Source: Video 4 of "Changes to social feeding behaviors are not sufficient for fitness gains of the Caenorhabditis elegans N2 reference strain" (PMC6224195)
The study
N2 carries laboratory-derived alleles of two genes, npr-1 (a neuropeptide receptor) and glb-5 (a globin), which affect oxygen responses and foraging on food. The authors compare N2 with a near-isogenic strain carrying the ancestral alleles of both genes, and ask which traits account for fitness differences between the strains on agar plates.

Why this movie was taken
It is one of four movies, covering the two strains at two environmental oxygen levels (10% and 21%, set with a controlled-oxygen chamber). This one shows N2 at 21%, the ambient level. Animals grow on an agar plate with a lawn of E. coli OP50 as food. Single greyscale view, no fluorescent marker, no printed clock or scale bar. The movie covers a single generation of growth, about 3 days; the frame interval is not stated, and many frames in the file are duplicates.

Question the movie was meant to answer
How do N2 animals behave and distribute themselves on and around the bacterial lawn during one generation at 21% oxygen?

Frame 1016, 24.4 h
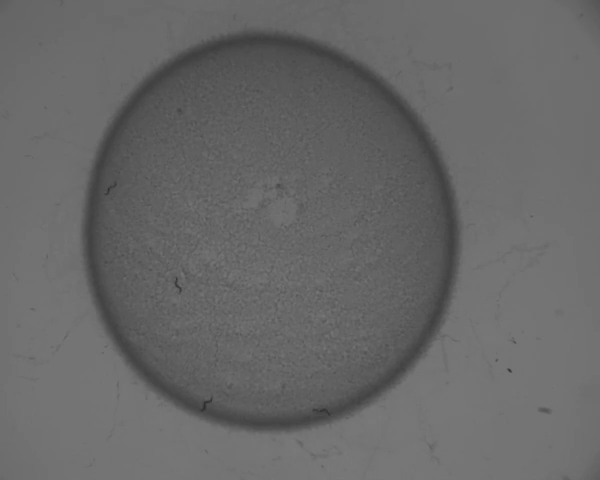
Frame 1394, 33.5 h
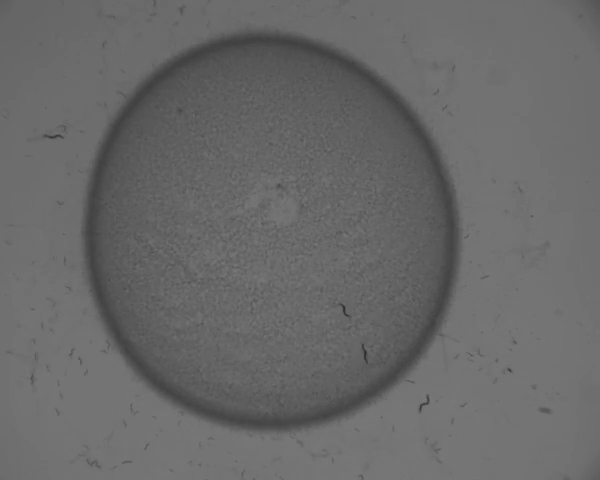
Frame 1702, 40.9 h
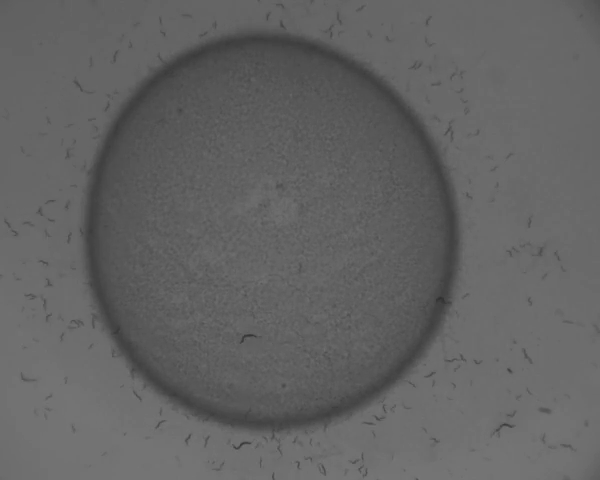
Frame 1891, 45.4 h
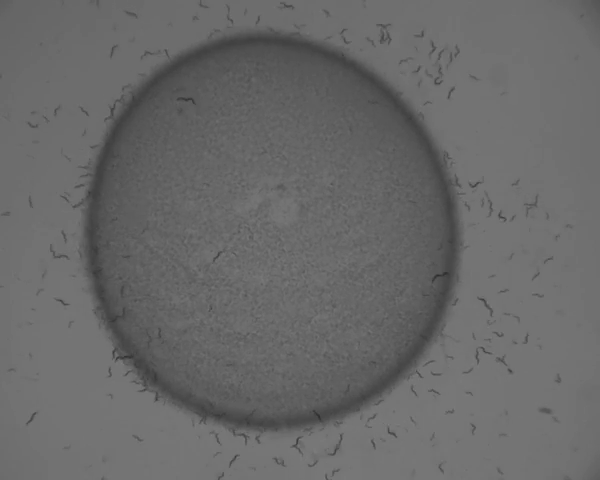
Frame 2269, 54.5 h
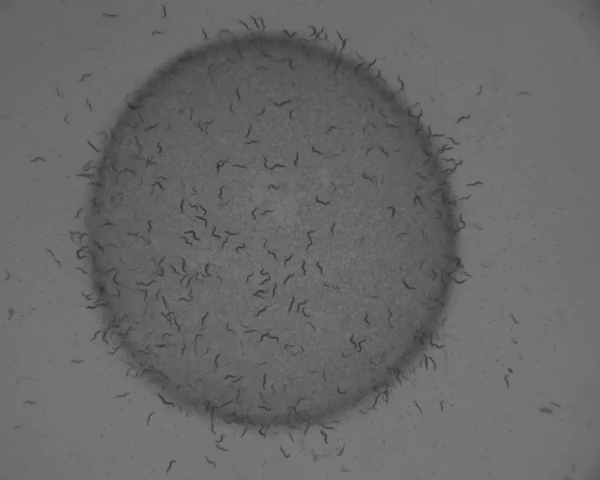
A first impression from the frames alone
N2 larvae spend about 15 h mainly off an almost untouched lawn before entering it. Seen: short larvae build up on the agar from about 27-29 h, ring the lawn by about 41 h, and few are visible inside until after 45 h, although the lawn is intact and adults inside it are obvious. Established: C. elegans larvae are usually found on or near bacteria. According to the summary's comparison, the ancestral-allele strain lacks this ring at 21% oxygen but shows it at 10%. Inference: a stage-dependent response to thick lawn or its low oxygen, or a physical barrier to small bodies, could keep larvae out; in the ancestral strain at 21%, avoidance of high oxygen could hold them at the edge instead. Hidden larvae inside thick bacteria remain a serious alternative.

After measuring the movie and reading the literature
Young worms gather around, not on, thick food
On one plate with an intact thick patch of bacteria, 97 of 125 moving worms in view at 38 hours (nearly all young) were on the bare jelly just outside it, although their mothers had stayed almost entirely on the food, and in a strain with ancestral gene versions at normal oxygen the young were at the edge of the food instead; deeply buried young could not be counted.

Two limits come first. Deeply buried larvae cannot be counted in these movies, and no single larva was followed. What follows concerns visible animals on one plate per condition.

Four N2 adults sit on a thick, nearly untouched lawn at 21% oxygen. From about 24 h small larvae appear on the bare agar beside it. They form a band hugging the edge: 97 of 125 moving objects are on agar at 38 h, 116 of 166 at 41 h and 135 of 209 at 44 h, with 10-18 in the lawn interior. Density falls away from the edge. Objects then accumulate at the rim, the outer lawn and finally the centre by 53 h. Median size on agar roughly doubles between 30 and 44 h, so they are feeding somewhere; where is inference.

Could the lawn hide them? Real larvae pasted into it are recovered almost always at full contrast, in 51-83% at half contrast and in 0-8% at a fifth. A final control showed that most faint objects inside the lawn are texture also present before larvae, and that only about 6-9 per frame have larva-like contrast at 34-41 h. Surface or half-buried larvae are therefore few inside; deep ones remain possible. The population balance is mixed. From 44 to 50 h the agar loses about 114 and rim plus core gain 97. From 50 to 53 h the core gains about 109 with no further agar loss, and in the ancestral strain at 10% the lawn gains more than the agar loses.

Were eggs laid outside? In N2 at 21% only 10 of 474 adult-size detections before 26 h were on agar. Ancestral mothers at 21% strayed about as little (6 of 539), yet had essentially no larvae outside. Adults did leave at 28-30 h, after larvae appeared, as PMC5579267 would predict. In N2 at 10% mothers strayed more, so egg placement may matter there.

The halo appears on 3 of 4 plates: N2 at both oxygen levels and, more weakly, the ancestral strain at 10%. In the ancestral strain at 21% larvae sit at the rim, matching the adult bordering plotted in Figs 2a and 3a. The paper plots no larval or off-lawn class. The nearest opened paper says larvae do not leave food, in a 24 h assay. Ten searches found no report of the halo, which cannot prove absence. Oxygen, thickness or mechanics as cause is untested; a fluorescent marker, or cutting out the lawn at 38 h, would decide the buried fraction.

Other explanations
1. Most larvae are deeply buried and the halo is a visible minority; they surface as they grow and the lawn thins. About 0.33. For: the balances above, and 0-8% recovery at 0.2 contrast. My earlier argument that core larvae are fainter (0.075-0.08 against 0.11-0.13 on agar) is withdrawn as evidence: the pre-larval noise control gives similar faint objects, and pasted half-contrast larvae look the same (0.066-0.071), so faintness is not diagnostic. Against: few half-contrast larvae, ordered front, 44-50 h balance.
2. Eggs laid on agar by straying mothers. About 0.15 for early N2 21% larvae; likelier after 28 h and in N2 10%, where 34 of 119 adult-size detections at 8-12 h were on agar (adult detection poor afterwards). Against in N2 21%: 10 of 474, and the ancestral control. Eggs are not resolved and trips shorter than 9 min could be missed.
3. Debris, compression or splicing. Below 0.03: objects move, grow and recur on two other plates.
4. Simple avoidance of low oxygen in the lawn by N2 larvae. About 0.1 as sole cause: the halo occurs at 10% in both strains, which neither proves nor excludes it; lawn thickness and age differ between plates and were not measured.

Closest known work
Nearest opened: PMC5579267. N2 adults leave an OP50 lawn more once L1 larvae populate it. Same: adults here leave from 28 h, after larvae appear. Differs: its text says larvae themselves did not show food-leaving over 24 h (its Fig 3A not viewed). Left as new: a halo of growing larvae outside an intact lawn, its later rim-first entry, and its absence in one plate of the ancestral strain at 21%.
PMC6224195 (source, opened): adult bordering by ancestral alleles at 21% and its loss at 10%. The rim position of ancestral larvae is a juvenile version of this known result.
PMC10234630 (opened by keyword): individual behaviour through development; passages found concern tracking and size only.
Abstract only, not opened: PMC10077061 (hypoxia causes food leaving; possible mechanism), PMC10335835 (mothers prefer laying on the lawn; rival 2), PMC7202895 (oxygen-driven patterns of dense worms on food).

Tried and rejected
Drift or duplicated frames: rejected. Missed surface larvae in the lawn: rejected by pasting; deep burial: not testable. Fainter core larvae as proof of burial: rejected by the noise and pasting control. Mothers straying as the cause in N2 21%: largely rejected. Even scatter over the agar: rejected. A decisive conservation count failed: blurred by hatching, animals out of view and clumping, with results both for (44-50 h) and against (50-53 h, movie 1). Adult contrast inside against outside (0.35-0.40 in core; 0.36-0.37 on agar at 30-34 h, 0.20-0.24 at 38-41 h) is unreliable late because large larvae enter the adult size class. N2 10% before about 40 h has condensation and uneven adult counts (0.9-6.6 per frame), and the ancestral 10% plate was moved before 25 h; both given less weight. One run crashed and was redone.

